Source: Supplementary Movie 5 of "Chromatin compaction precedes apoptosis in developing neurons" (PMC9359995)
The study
The authors film the nuclei of living mouse cortical neurons, grown in culture from newborn pups, to follow how chromatin is arranged in cells that survive and in cells that die in different ways. Some cultures are left untreated; others receive drugs, such as the apoptosis inducer staurosporine.

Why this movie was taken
It is one of a set of single-neuron examples chosen to represent different cell fates. It shows one neuron after 8 days in culture. The neuron expresses H2B::mCherry, a fluorescent histone that labels chromatin, under a neuronal promoter; brighter grey means more H2B signal. There is one greyscale panel, from a spinning disk confocal microscope. Seven planes 2 µm apart were taken per time point and projected for analysis; the movie is probably such a projection. Frames are 10 min apart; the printed clock runs from -30 to 380 min, the first 30 min being baseline. The treatment after baseline, if any, is not stated for this cell. Scale bar 10 µm (stated for Movie 1 and the matching figure; assumed here).

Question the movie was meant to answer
Do the size of the nucleus and the distribution of its chromatin signal change over about 7 h, and if so, how and when?

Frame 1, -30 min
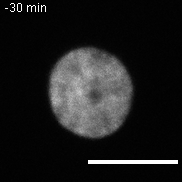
This is the nucleus of a postmitotic mouse cortical neuron, seen through H2B::mCherry, a labelled core histone built into nucleosomes, so local signal reports how much chromatin is packed there. In healthy neurons, open, transcribed euchromatin fills most of the nuclear volume. Denser heterochromatin gathers at chromocenters, around nucleoli and under the lamina, while nucleoli, rich in ribosomal RNA and protein, largely exclude histones. The lamina, the tethered chromatin and the osmotic balance between nucleus and cytoplasm together set nuclear size. Dying cells disturb this differently: apoptotic caspases and nucleases typically condense and fragment chromatin, whereas ion and water imbalance can swell or shrink the nucleus. The experiment asks which course, if any, this neuron takes.

At the start of baseline the neuron looks intact. Its nucleus is smoothly rounded, about 9 by 10 µm if the bar is 10 µm, and H2B fills it with only gentle variation between denser and looser territories. The chromatin-poor spot near the centre is probably a nucleolus, its contrast softened if this is a projection. No compact clumps, condensed rim or fragments suggest that death has begun, although H2B alone cannot show whether the plasma membrane or mitochondria are sound.

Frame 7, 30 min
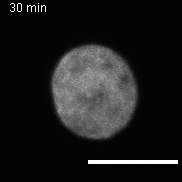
The neuron keeps an intact interphase nucleus across the end of baseline and the next 30 min, with no sign of a death programme. Its chromatin neither collapses nor fragments, and the envelope outline stays smooth. The nucleus enlarges slightly: projected area gains about 6-8%, mostly between -10 and 10 min, and then levels off. That exceeds the 1-2% scatter of the first three frames, so modest water uptake is possible, but slight flattening or tilting would look the same.

Meanwhile the chromatin turns almost as one body, by about 50 degrees in the plane from -30 to 30 min. The H2B-poor pocket now near the nuclear edge is probably not new: it matches one that lay elsewhere along the periphery at -30 min and was carried round. Rigid rotation of chromatin is known in cultured cortical neurons (PMC8099114). The compact central spot also becomes broader and fainter, so some local movement or tilting is added, but none of this means chromatin loosening. The H2B signal is about 10% dimmer per area while its total falls only about 3%, so spreading over a larger outline explains most of the dimming; histone loss cannot be inferred.

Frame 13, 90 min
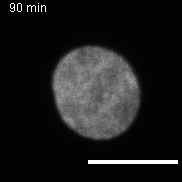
The neuron holds its nuclear size and average chromatin packing steady through 90 min, apparently still alive and outside any visible death programme. Projected area stays within about 3% of its 30 min value and the envelope remains smooth, so the small earlier enlargement has not progressed much, which argues against rapid osmotic swelling.

Inside this stable outline, the chromatin landscape keeps rearranging, now in a different way. The H2B-poor pocket near the edge fades by about 50 min, and a compact H2B-poor spot is distinct only at 40 min. Between 40 and 50 min no turn in the plane brings the old pattern back, so the nucleus probably rolled out of the plane, or local domains moved; a small focus shift could also contribute. Cultured cortical neurons are known both to rotate their chromatin and to reorganise it internally (PMC8099114). From 70 to 90 min the pattern is steadier, with broad H2B-poor areas near two parts of the periphery and only a turn of about 10 degrees. Dense and loose territories exchange places without a lasting gain in contrast, so there is no evidence of net condensation or decondensation.

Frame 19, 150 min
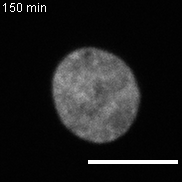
The neuron still maintains an intact interphase nucleus two and a half hours after baseline, with no collapse, fragmentation or progressive swelling. Its short axis is unchanged and its long axis is at most about 2% longer at 150 min, too little to separate from frame-to-frame variation or slight tilting.

The nucleus swings once more and then nearly stops turning. It turns back by about 10 degrees to 100 min and forward by about 20 degrees to 110 min; after that its net turn is small and the landmarks become easy to follow. A small H2B-poor pocket beside the envelope stays near the same place from 110 to 150 min, and a second one appears briefly just inside it at 140 min. The central H2B-poor area is more compact at 130-140 min, probably a nucleolus or interchromatin space, while a broader poor area near the opposite edge persists. The dense patch at the rim until 110 min then fades, so it was not the start of a condensed shell. Fine contrast is about 10% higher at 150 min than at 90-130 min, but so small a gain in the last frame could come from modest focus change, so lasting chromatin compaction is not established.

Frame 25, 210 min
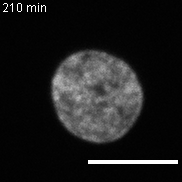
The neuron's chromatin begins to separate more clearly into dense and loose territories, while the nucleus keeps its size. Fine H2B contrast climbs almost steadily from 150 min, pausing only briefly at 180 min, and is about 45% higher by 210 min. By then the central H2B-poor spot is sharper and darker, with smaller poor pockets around it and brighter patches between them. The pocket beside the envelope persists, as does a second just inside it from 170 min, and the nucleus hardly turns, so the same landmarks are being accentuated rather than new regions rotating into view.

This looks like early, partial compaction, with nucleosomes drawing together and widening the interchromatin spaces. A focus shift is a weaker explanation, since the nuclear edge stays equally sharp. In HeLa cells, ATP loss and raised divalent cations or polyamines compact chromatin, whereas blocking transcription alone has little effect (PMC3694102). Stress is not the only option: strong activity makes H2B more granular, transiently, in living cortical neurons (PMC8099114).

The nucleus grows rounder, about 4% wider and 3% shorter with only about 2% more projected area, suggesting altered cytoskeletal tension or slight tilting rather than swelling. Neither pyknotic shrinkage nor fragmentation is visible.

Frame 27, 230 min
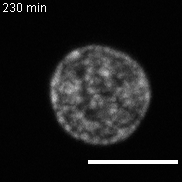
The neuron appears to lose control of nuclear volume and chromatin packing within about 10 min. At 220 min its nucleus is near its 210 min size, with about a fifth more fine contrast. By 230 min it is about 12% wider and 9% taller than at 210 min, giving roughly 20% more projected area with a smooth outline. Flattening could contribute, but enlargement on both axes suggests water entry. H2B dims by about a fifth per area while its total falls only about 5%, as expected if nearly the same chromatin is spread over a larger nucleus.

Chromatin reorganises in the same step. H2B gathers into small dense patches, probably including chromocenters, and a nearly continuous thin rim, presumably held at the lamina, while wider H2B-poor channels open between them. Much of the coarse pattern is still recognisable from 220 min, so existing domains are probably being condensed. This supports the earlier hint of compaction: chromatin condenses locally as the nucleus swells. Failing ion pumps or channel opening could do both, drawing in water while altered cations collapse chromatin. The swelling resembles necrotic or excitotoxic injury more than classical apoptotic shrinkage, but death is not yet shown.

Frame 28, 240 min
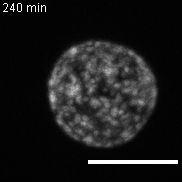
The neuron's nucleus keeps swelling at nearly the pace of the previous step: it gains about 8% in width and 7% in height, or roughly 16% more projected area, and now measures about 12 µm across. A second enlargement on both axes makes a focus or tilt artefact unlikely and strengthens the case for sustained water entry, although flattening could still contribute.

Chromatin separates further as the nucleus expands. H2B gathers into many discrete granules, and the channels between them become wider and darker. Several bright patches, including one above the centre and one at the rim, remain recognisable, so existing domains are probably condensing and being carried apart. The rim becomes thinner and more beaded, as expected if lamina-tethered chromatin is stretched over a larger surface.

Ionic imbalance probably drives both changes, with altered cations promoting local chromatin collapse. H2B stays within a continuous outline, so gross nuclear rupture is not visible; plasma membrane failure cannot be judged.

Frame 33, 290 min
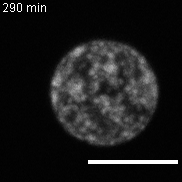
The neuron's nucleus stops swelling and begins to shrink back slightly. It gains only about another 4% in projected area by 250-260 min, then loses roughly 7% from that peak by 290 min, ending close to its 240 min size. The decline is small but steady. Water entry has therefore probably run out of driving force, either because solutes have equilibrated or because the stretched lamina resists. Plasma membrane rupture could also release the pressure, but H2B cannot show it.

Chromatin changes more than size. Discrete granules and dark channels are clearest at 250-260 min; from 270 min the granules blur into fewer, broader clusters around merged H2B-poor spaces. The major dense patches keep their relative positions, so the scaffold is largely preserved. Small condensed domains may be coalescing or loosening at their edges, although focus drift could soften the texture too. The outline stays continuous, with no apoptotic fragmentation or recovery of the original fine, even chromatin.

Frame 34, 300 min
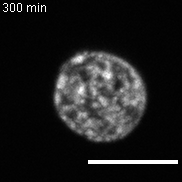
The neuron's nucleus abruptly loses its swollen volume: in 10 min both axes shorten by about 14%, from roughly 12 to 10 µm, and projected area falls about 27%. This dwarfs the slow decline since 260 min and brings the nucleus near its pre-swelling size. Water has probably left quickly, perhaps because plasma membrane failure released the swelling pressure, or because ion transport partly recovered. Rounding up from a flattened shape could contribute; H2B cannot distinguish these.

The chromatin is drawn inward with the envelope. The dense patches at the rim, above the centre and inside one side keep their arrangement but move closer together, while H2B-poor channels narrow. H2B signal brightens, as expected if retained histone is packed into a smaller nucleus, so gross chromatin loss is unlikely. Coarse clumps and a thin rim persist despite the recovered size, arguing against simple reversal. The outline stays continuous, without apoptotic fragmentation.

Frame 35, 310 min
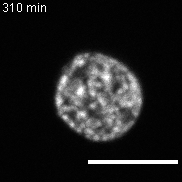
The neuron's nucleus keeps losing volume, but much more slowly: its width falls about 5% and its height about 2%, so projected area drops roughly 9% after the 24-27% fall of the previous step. At just under 10 µm across, it has already passed below its size just before swelling, by about 10% in area, and is back near its first baseline size. It has therefore probably given up at least the water that entered. The slowing fits a nucleus approaching a new osmotic or mechanical balance, but one interval cannot show whether it will stop there or go on to pyknosis.

The chromatin keeps its collapsed arrangement. The same dense patches remain, while the H2B-poor spaces beneath the rim and near the opposite edge look more distinct, and the peripheral chromatin broadens on the side that moves inward most. Chromatin that is about twice as contrasted as just before swelling, in a nucleus no larger, further argues against recovery. The envelope flattens between two rim patches, with faint H2B signal just outside the dense rim; slack lamina buckling, a sloping nuclear face, rim chromatin pulling inward or a small bulge is possible, but rupture is not shown.

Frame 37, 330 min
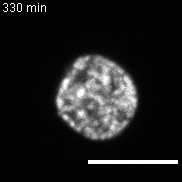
The neuron's nucleus keeps losing volume, now slowly and steadily: each 10 min step removes roughly 6% of its projected area, about two-thirds of the previous loss. At about 9 by 9.4 µm, it is now clearly too small: about a tenth below its first baseline area and a fifth below its area just before swelling. A nucleus simply returning to its old osmotic balance should have levelled off before this, so continued loss favours progressive, pyknosis-like condensation, although it is still far from a small, uniformly dense remnant.

Shrinkage is uneven. The envelope moves in most on the side where peripheral chromatin had begun to broaden, and that chromatin becomes a thicker, brighter band. The H2B-poor pockets beside it narrow and partly fill, while the main dense patches keep their order and draw closer. Squeezing out of nucleoplasm probably packs existing chromatin, though tilting could exaggerate the asymmetry. The flattened stretch of envelope persists, and its outer edge still fades more gradually than elsewhere, without spreading outward. A lasting, non-spreading halo fits a sloping face or chromatin drawn off the envelope better than leakage through a rupture. No apoptotic fragmentation is visible.

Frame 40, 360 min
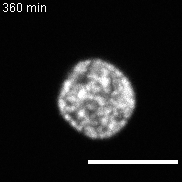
The neuron's nucleus has shrunk further below its starting size, which strengthens the case for slow, pyknosis-like condensation over a return to normal volume. At about 8.5 by 9 µm, it has lost roughly 10% of its projected area since 330 min and is some 20% below its first baseline area. Both axes shorten by a similar 5-6%, so tilting alone is a poor explanation. The loss is slowing, from about 5% in the first 10 min to just under 3% in the last, continuing the deceleration since the abrupt drop.

The chromatin is compressed largely in place. The pattern barely changes from frame to frame beyond shrinking with the nucleus, so the turning and remodelling of the early nucleus have stopped. The main dense patches keep their order, while the H2B-poor pockets beneath the flattened envelope and near the opposite edge narrow and partly fill, and the thickened peripheral band becomes more continuous. Relative contrast therefore falls a little as overall density rises. Nucleoplasm is probably still being squeezed out from between already collapsed domains. Coarse clumps and a continuous outline persist, without apoptotic fragmentation or a uniformly dense remnant.

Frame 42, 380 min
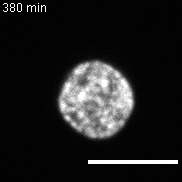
The neuron's nucleus is still losing volume as the movie ends, but the shrinkage is slow: its projected area falls about 4-5% in 20 min, to roughly 8.3 by 8.6 µm, nearly a quarter below its first baseline area and about 30% below its area just before swelling. This decelerating course fits water being squeezed out until the packed chromatin and lamina resist, rather than active dismantling by apoptotic nucleases.

The collapsed chromatin stays in place and no longer moves within the nucleus. The brightest patches and the thick peripheral band persist, while the H2B-poor pockets and the rounded area below the centre become less distinct by 380 min. Further packing could fill them; the nuclear edge stays sharp, so defocus is less likely. Contrast is still about twice the baseline value.

Overall, chromatin contrast rose before and during swelling to about 1.4 times the 210 min area, followed by abrupt volume loss and slow condensation without fragmentation. The study's three apoptotic example nuclei end at about a third or less of their starting area, with no comparable sustained swelling; this one keeps about three quarters. This favours necrotic-type, osmotic death over classical apoptosis, but H2B alone cannot confirm membrane failure, the trigger or complete pyknosis.

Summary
In a living neuron, ion and water balance, tethered chromatin and the lamina set nuclear volume, while charge-sensitive nucleosome packing sets chromatin texture. This neuron kept a smooth nucleus of about 9 by 10 µm with fairly even H2B until about 150 min, apart from a slow gain of roughly 10% in projected area, mostly near time 0, and an early turn of about 50 degrees that carried the chromatin round. Fine chromatin contrast then rose almost steadily from 150 to 220 min, roughly doubling its baseline value, at nearly constant size. Between 220 and 240 min the nucleus swelled to about 12 µm, probably by water entry, as H2B collapsed into granules and a thin rim. Size peaked at 250-260 min, at about 1.4 times the 210 min area. It declined slightly to 290 min, then area fell about 25% by 300 min. Slower, decelerating shrinkage continued to 380 min, ending nearly a quarter below the starting area. Chromatin stayed clumped inside a continuous outline, without fragmentation. This favours necrotic-type osmotic injury over classical apoptosis, but death itself was not measured.

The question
Yes, both change, and the movie answers this clearly for this neuron. Nuclear area creeps up slightly to 220 min, rises sharply at 230 and 240 min, peaks at 250-260 min, drops abruptly between 290 and 300 min back to its pre-swelling size, and is below its first baseline value from about 320 min. H2B goes from nearly even (-30 to 150 min) to increasingly contrasted (160-220 min), then granular with a rim (230-260 min), and finally to coarse, bright, tightly packed clumps (300-380 min), whose relative contrast declines as the spaces between them fill. Total H2B signal stays within about 10% of its starting value, so the changes are mainly redistribution and packing. The movie answers only partly how this happens: ion failure and water flow are inferred, projected area is not volume, and the cause and cell fate are not shown.

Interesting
1. *Chromatin contrast rises for about an hour before swelling.* Falling ATP or altered cations may compact chromatin before volume control fails; ATP depletion does so in HeLa cells without needing transcription loss (PMC3694102). The study's apoptotic examples also become granular before their final nuclear collapse, so compaction alone does not tell the two fates apart; the swelling does. Confidence is moderate for the order in this cell, since the nuclear edge shows no matching focus change, and low for the cause. Full z-stacks with calcium or ATP reporters, across many neurons, would test it.

2. *Main dense patches keep their relative order through swelling and shrinkage, and the chromatin finally stops moving.* Chromatin may collapse onto existing domains, anchored by a lasting lamina and chromatin network, rather than being dismantled. The early nucleus rotated and remodelled; after about 310 min successive patterns are almost identical, as in the late condensed nuclei of the apoptotic examples. Confidence is moderate. Tracking labelled chromocenters with lamin, with and without lamin depletion, would test this.

3. *Volume falls abruptly at 290-300 min, then the envelope flattens on one side, where a faint H2B edge outside the dense rim lasts from 310 min to the end.* Plasma membrane failure could release swelling pressure and leave a slack lamina; the halo does not spread, so a sloping face or chromatin drawn off the envelope is likelier than a leak. Confidence is high for the abrupt loss of projected area and low for the cause or any rupture. Faster 3D imaging with a membrane-impermeant dye, a lamin marker and a soluble nuclear reporter would separate plasma membrane leakage from envelope rupture.

